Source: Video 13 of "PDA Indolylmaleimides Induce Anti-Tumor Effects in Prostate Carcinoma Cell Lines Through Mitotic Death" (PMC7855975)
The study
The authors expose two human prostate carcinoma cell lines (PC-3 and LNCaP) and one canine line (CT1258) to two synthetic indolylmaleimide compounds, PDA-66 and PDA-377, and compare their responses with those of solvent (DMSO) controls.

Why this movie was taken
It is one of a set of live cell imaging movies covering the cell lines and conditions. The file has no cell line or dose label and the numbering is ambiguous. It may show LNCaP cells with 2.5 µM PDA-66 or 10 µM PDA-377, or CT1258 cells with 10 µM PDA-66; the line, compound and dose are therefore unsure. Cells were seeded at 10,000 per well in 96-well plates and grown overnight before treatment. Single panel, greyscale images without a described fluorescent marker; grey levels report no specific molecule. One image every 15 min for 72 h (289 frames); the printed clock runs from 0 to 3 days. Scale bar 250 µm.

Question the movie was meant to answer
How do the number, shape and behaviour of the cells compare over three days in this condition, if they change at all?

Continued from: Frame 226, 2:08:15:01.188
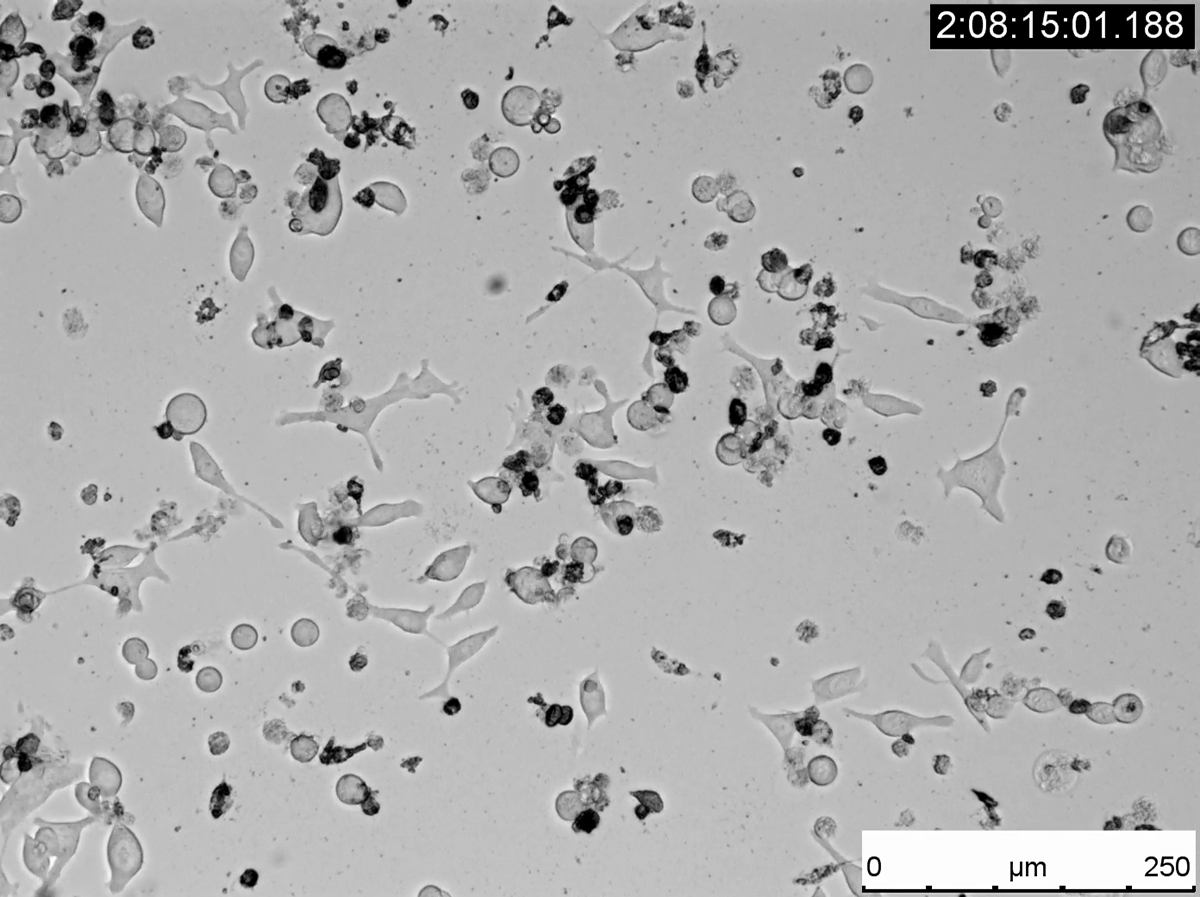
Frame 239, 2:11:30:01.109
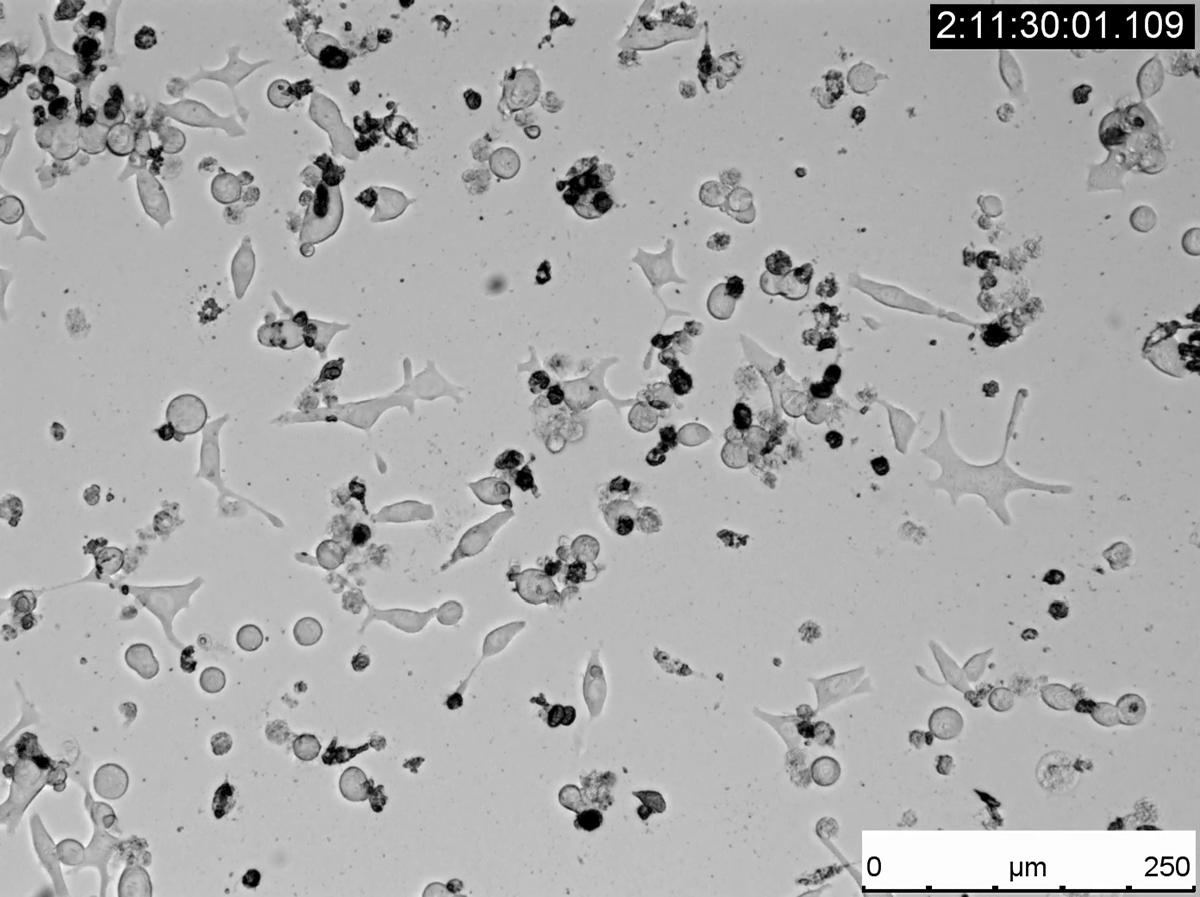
The surviving cells still switch between spreading and collapse, and the division-like pair now looks unproductive. The two touching spheres below the central-left patch become one bilobed body by 59.5 h. Furrow regression could explain this, leaving a cell with extra DNA, but relaxation of an abnormal constriction without mitosis is also possible; either reading weakens my division suggestion.

In the central group, a flat, ragged cell gathers into a mass of blebs by about 57.25 h, then turns pale and granular by 59–59.5 h, probably losing membrane integrity. The neighbour touching it extends several processes. Beneath them, a spindle contracts into a lemon shape and pulls attached dark corpses away by 58.5 h.

Right of the right-hand clump, the triangular cell spreads by 58 h into a many-armed star over 100 µm wide, so protrusion remains vigorous without a dominant axis. By contrast, the branched cell above the central group breaks its link and withdraws its long process by 58 h. Net growth is not evident.

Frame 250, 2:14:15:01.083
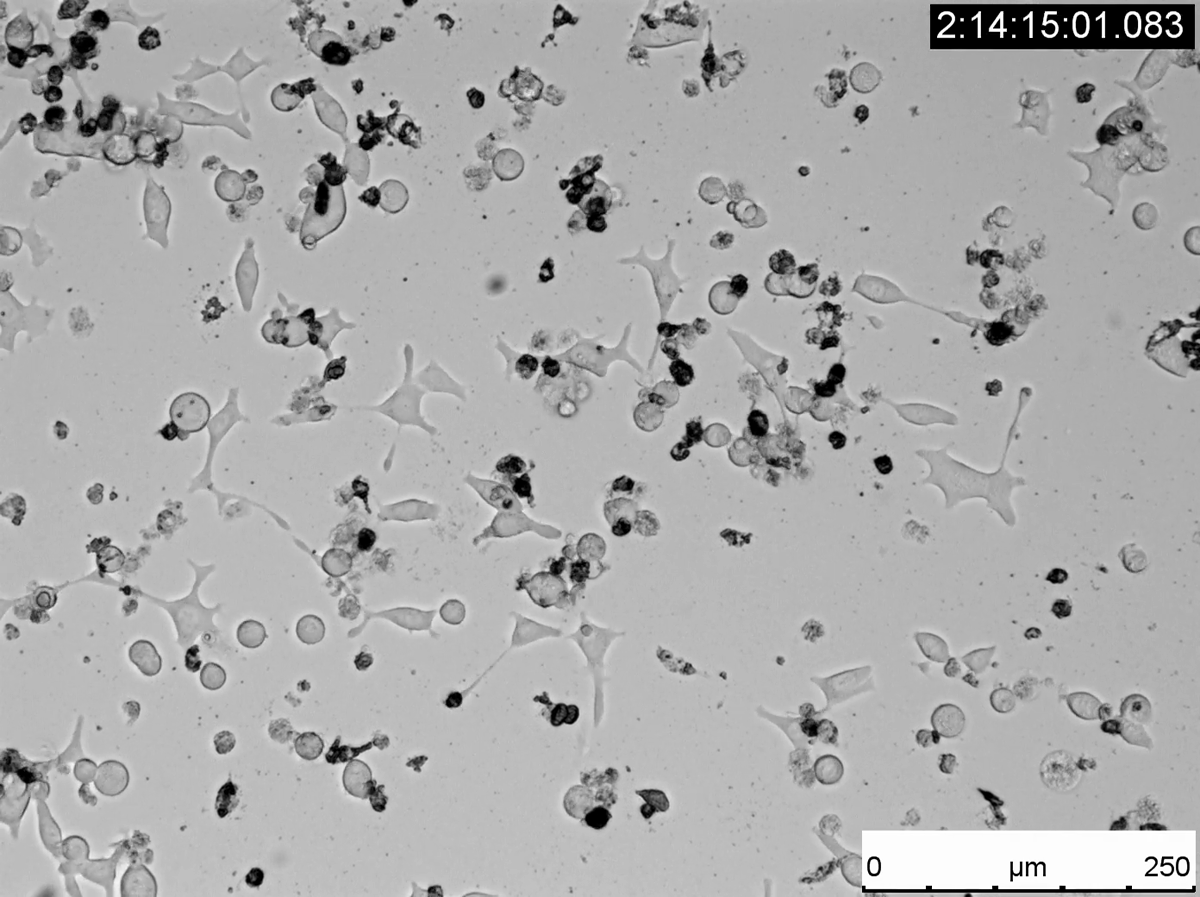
The surviving cells are trading old protrusions for new ones, with retraction of a long arm often the fastest step. The star-shaped cell right of the right-hand clump holds its long right arm to about 61.75 h but loses it by 62.25 h, while its tall upper arm stays anchored; one adhesion site probably failed under tension. Left of the central group, a long cell gradually shortens its leftward process and sends a lower arm toward a cytoplasmic remnant.

Below the central group, two spindles broaden their facing ends and meet by about 61.75 h, one still tethered to a dark corpse. Just above them, a cell rounds at 60 h and respreads by 61.75 h, again without visible daughters.

Near the top, a pale swollen cell becomes dark and ragged within about 30 min, so death continues. The bilobed body almost loses its furrow, becoming a nearly smooth ovoid around 60–60.75 h, then indents slightly again by about 62.25 h. Its two lobes therefore probably share one cytoplasm, and furrow regression or a relaxing constriction fits better than completed division. Net growth is not evident.

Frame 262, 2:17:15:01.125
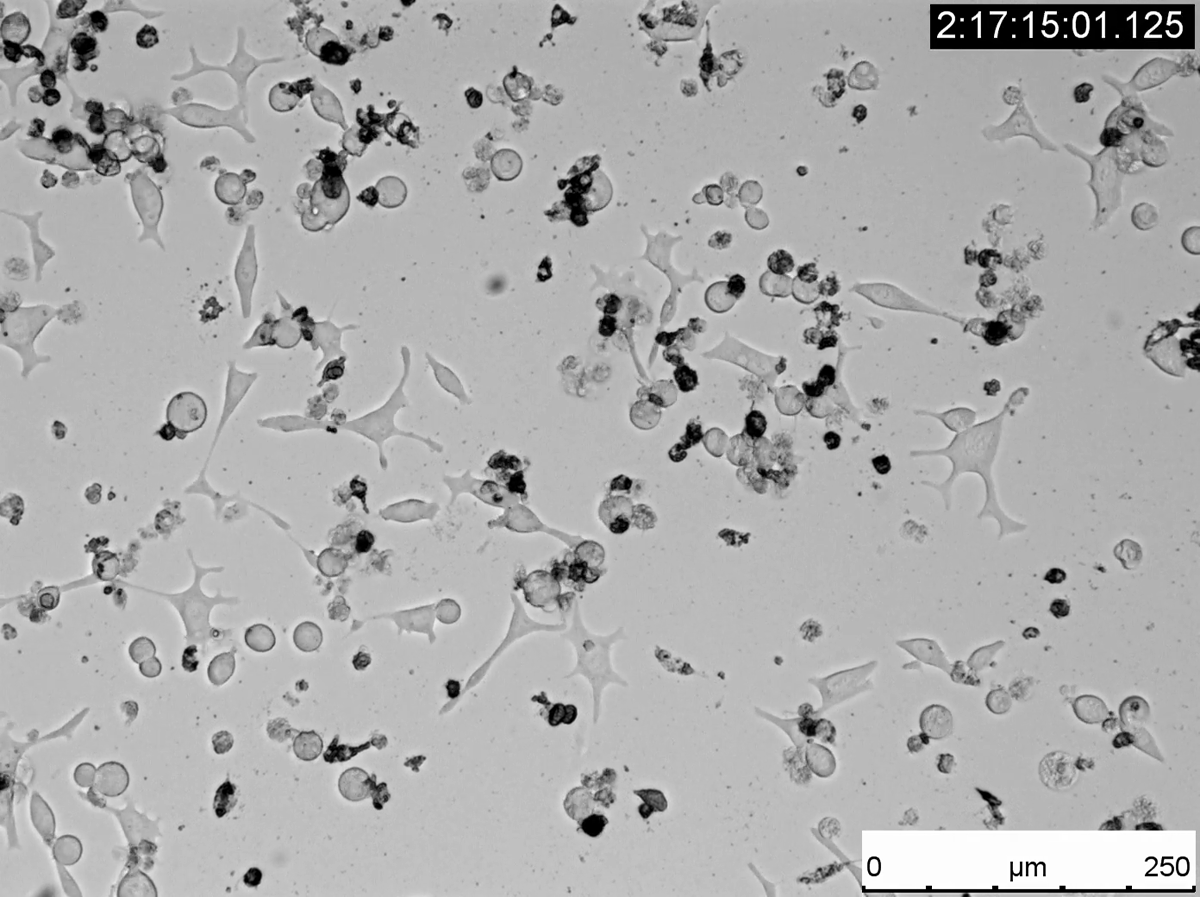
The cells are still redistributing contractile tension, and here it tows corpses while loosening cell-cell links. At the left of the central group, the flat cell attached to two dark bodies loses its leftward anchorage between 64.25 and 64.75 h; the bodies jump toward it while its lower tail stays fixed. This fits adhesion failure followed by recoil.

Left of the group, the star-shaped cell's small companion detaches by about 63.75 h and becomes a spindle. Below the group, the thread to the dark corpse thickens into a broad process by 64.75 h, suggesting living cytoplasm flows along it. The star beside the right-hand clump shifts up its shortening arm and grows a lower one as a spindle comes into contact. Near the top right, a ragged cell spreads into a triangle within 30 min.

The bilobed body pinches into two touching spheres again by about 64.25 h. A furrow that nearly vanished and then re-forms points to a cortex constricting repeatedly around joined cytoplasm, although closely pressed daughters cannot be fully excluded. Net growth is not evident.

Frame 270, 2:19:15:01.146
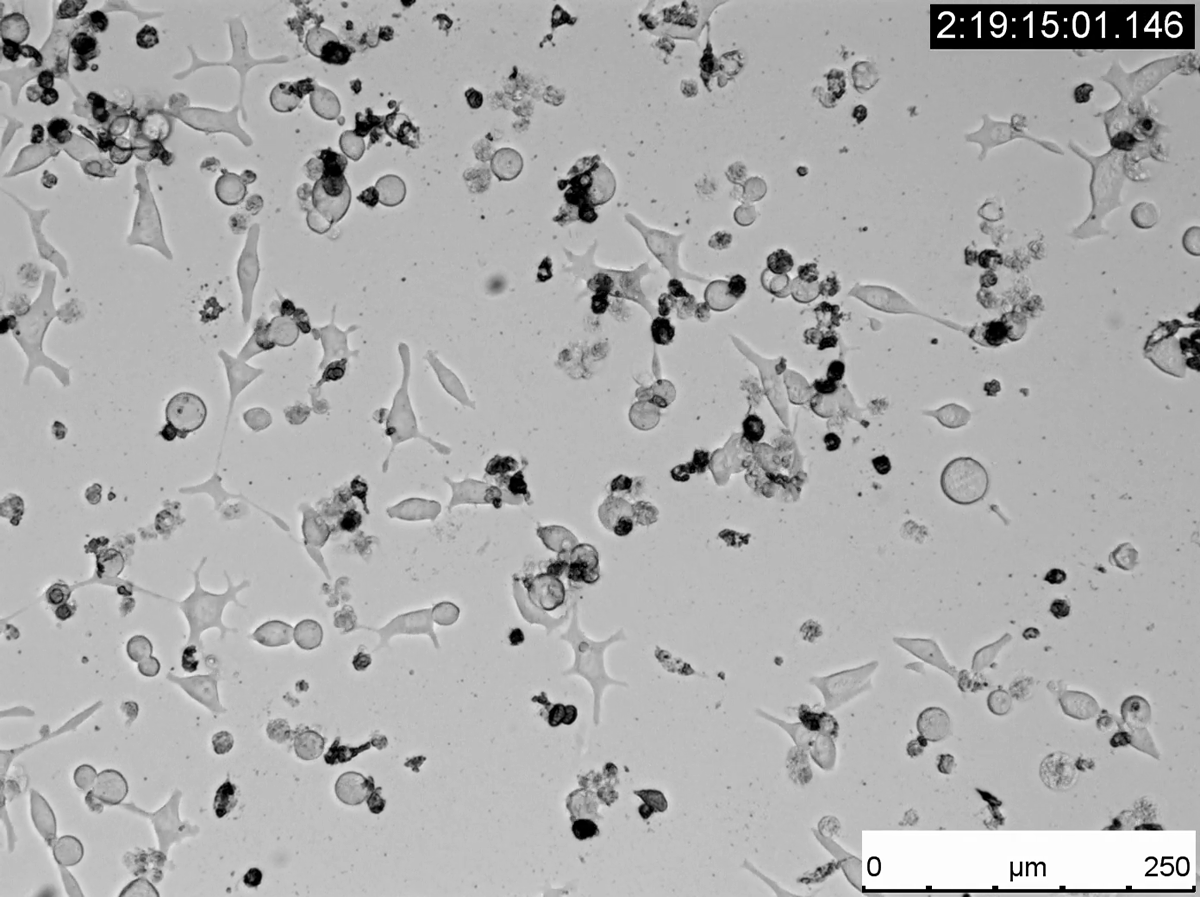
The surviving cells still collapse faster than they spread, and the clearest case is the large star beside the right-hand clump. It keeps its arms until about 66 h, then pulls into a smooth sphere by 66.5 h, leaving a small cytoplasmic fragment where its lower arm was anchored. Contractility overcoming adhesion explains this, but mitotic entry looks similar; the sphere, roughly 35 µm wide, could also reflect extra DNA, which cannot be seen here.

Below the central group, the spindle tethered to a corpse keeps its long process through 66.5 h, then recoils: between 66.5 and 66.75 h the corpse jumps about 60 µm toward the cell. So fast a step fits a sudden loss of distal adhesion under stored tension rather than slow reeling in. Left of it, a round cell respreads within about 45 min into a tailed spindle, so rounding there was reversible.

The two touching spheres stay together and rounded, adding no support for division. Near the top, a ringed sphere gives way to granular debris, probably lysis. Net growth is not evident.

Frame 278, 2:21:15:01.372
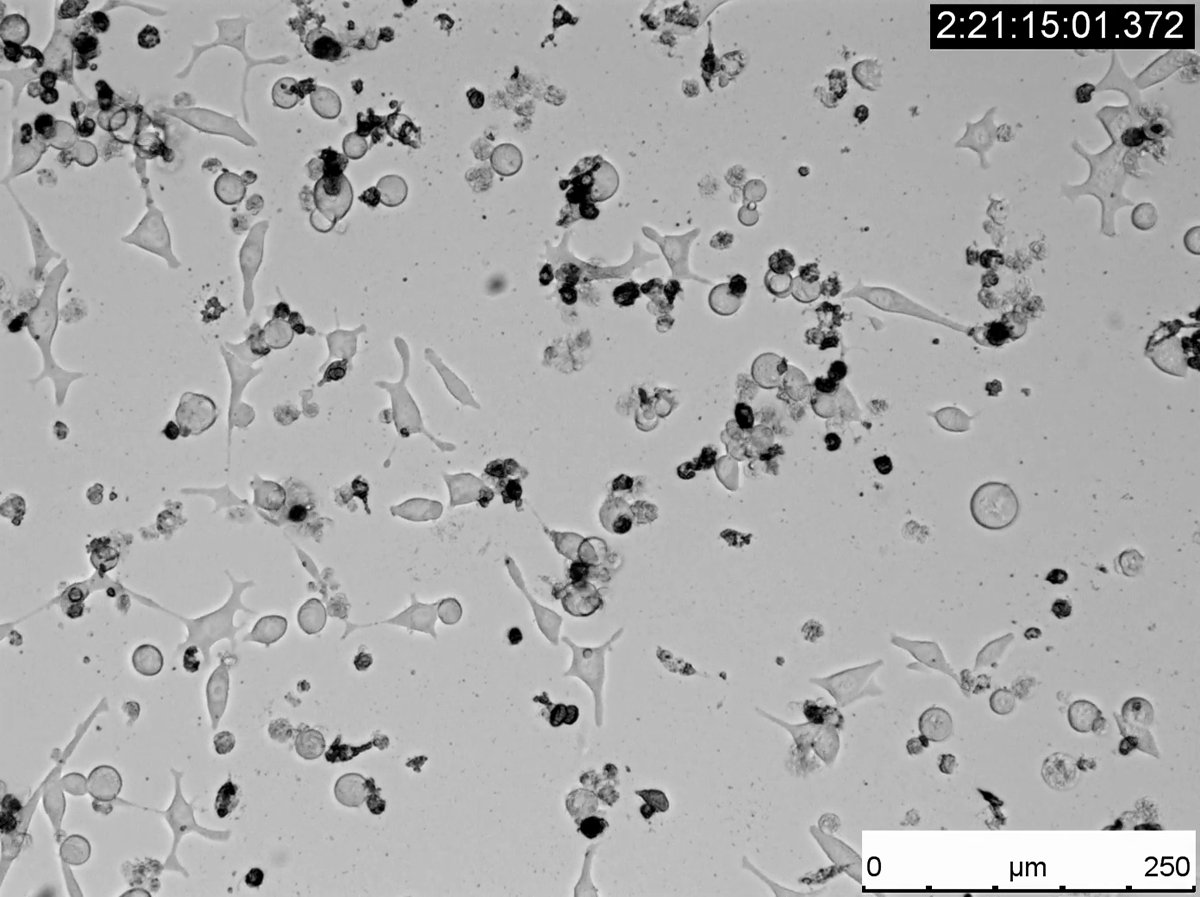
The surviving cells still remodel, but the round candidates for division again yield no spread daughters. Below the central-left patch, the two touching spheres of 67.25 h are one sphere by 67.5 h. It settles at about 21 µm wide, the same as the cell before it first pinched at 55 h, so the lobes were almost certainly still joined; unstable constriction or furrow regression fits better than separate daughters. The large sphere right of the right-hand clump stays smooth and undivided after about 2.75 h while drifting some 30 µm, which fits weak adhesion; mitotic delay remains possible.

Death continues: left of the right-hand clump, two adjoining round cells lose their thread by 68 h, bleb by about 68.5 h, then shrivel into ragged remnants by 69.25 h, an apoptosis-like sequence. In the clump itself, a spindle rounds by about 68.25 h.

Others still protrude. A flat cell pressed against a clump of spheres and corpses extends into a spindle by 69 h, while the star beneath it loses arms. Net growth is not evident.

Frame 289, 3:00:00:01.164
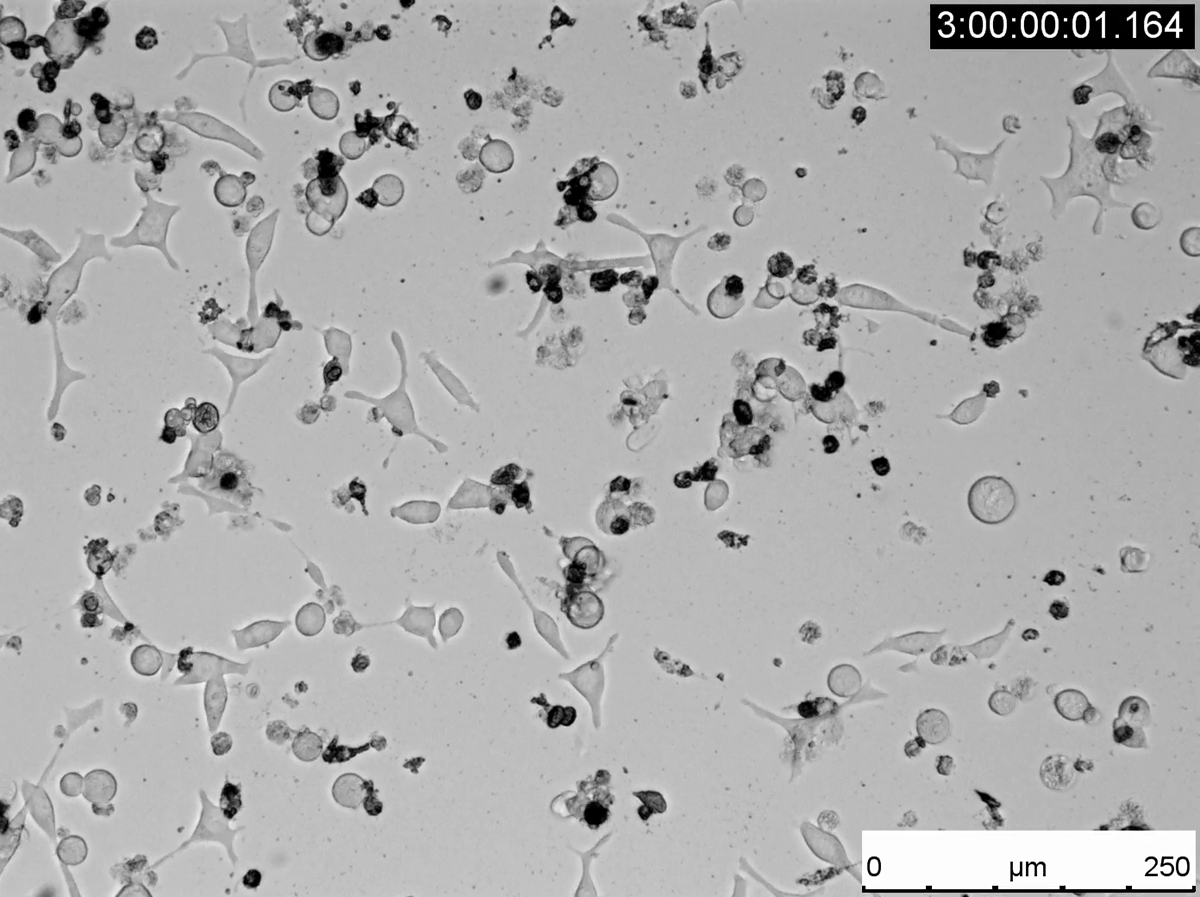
The population ends the three days as a mixture of motile survivors and persistent corpses, with neither cytokinesis into spread daughters nor net growth evident. Dark corpse material covers about the same area as at 41 h, so late deaths add little to it overall, partly because older corpses turn pale. In the central group, the cell with the tall arm adds a leftward arm by 70.25 h and keeps it. Below it, a round cell stretches into a spindle by 71 h, then rounds again by 72 h, so adhesion remains reversible.

Death continues too. A large round cell left of this group erupts into blebs by 70.25–70.5 h, then becomes dark-rimmed small spheres, an apoptosis-like sequence. Right of the group, a crumpled cell fills out at 70.5–71 h but is ragged by 71.5 h, with a pale bleb at 72 h. Its recovery fails, probably through loss of cortical or membrane control.

The large sphere on the right stays undivided for 5.5 h, making normal mitosis unlikely; mitotic delay or a detached, possibly polyploid interphase cell could explain it. Without the control, the compound's contribution stays unresolved.

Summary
These carcinoma cells balance integrin adhesion and actin-driven protrusion against actomyosin contraction, and their number reflects division minus death and detachment. At 0 h the population was sparse: flat patches and spindles sat among many round, probably weakly attached cells, with some debris already present. By 11.5–20.5 h patches contracted into round clumps, and blebbing, dark condensed bodies and pale ghosts appeared. From about 12 h, single cells repeatedly rounded and respread, often within hours. Extended cells usually collapsed faster than they spread, as when a stretched cell recoiled within 15 min near 33.5 h. Death was mostly blebbing then condensation, resembling apoptosis, and sometimes ballooning and probable lysis. Two cells cleaved abnormally. One near the top rounded by 4 h, blebbed, was furrowed by 6 h and became three unspread spheres by 24 h. Another pinched into unequal spheres at 55 h, relaxed, pinched again, and was one sphere by 67.5 h. At 72 h motile, often many-armed survivors remained among persistent corpses.

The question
Largely answered for this condition. Living cells did not visibly multiply and their number probably fell; I made no cell count, and overlap and field edges limit the estimate. The area covered by non-dark cell material was about 32% of the field at 0 h, 26% at 30–36 h and 32% at 72 h, the late recovery probably reflecting larger, better-spread survivors. Dark corpse material rose from 0.3% to 3% by about 41 h, then stayed level. In a companion movie of the study with similar-looking cells, whose condition is not certain, non-dark cover rose from 35% to 84% over the same time although dark bodies also appeared; failure to expand, rather than corpses alone, therefore sets this culture apart. Shape changed from patches, spindles and spheres to spheres, isolated spindles and large stars (0, 41, 59.5 and 72 h). Behaviour was dominated by reversible rounding, unstable polarity, death and failed cleavage, without a confirmed division into two spread daughters. The movie cannot by itself attribute this to a compound: it has no matched DMSO control, and the cell line, drug and dose are uncertain.

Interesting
1. Cleavage starts but does not yield spread daughters: one cell becomes three spheres (4–24 h), and another splits and rejoins at its original 21 µm width (55–67.5 h). Damaged spindles could cause this; PDA-66 destabilises microtubules, and treated canine lymphoma cells changed transcripts consistent with arrest at the spindle checkpoint (PMC5085236). Confidence is high for the shapes, moderate for abnormal cytokinesis, low for the cause. Test with H2B and tubulin reporters, plus matched controls.

2. Some cells appear enlarged. The undivided sphere on the right at 72 h is about 34 µm wide, against roughly 15–23 µm for round cells measured at 0 h. Growth without cytokinesis, polyploidy, fusion or swelling could explain it. Confidence in the size is high, in polyploidy low. Test with DNA content and a membrane reporter.

3. Survivors make several competing arms and rarely keep one axis (41 and 59.5 h), and recoiling cells drag corpses: one jumped about 60 µm within 15 min near 66.5 h. Weakened microtubule guidance is a guess; this may also be normal for the line. Confidence is high for the behaviour, low for the cause. Test with EB1 imaging, washout and myosin inhibition.

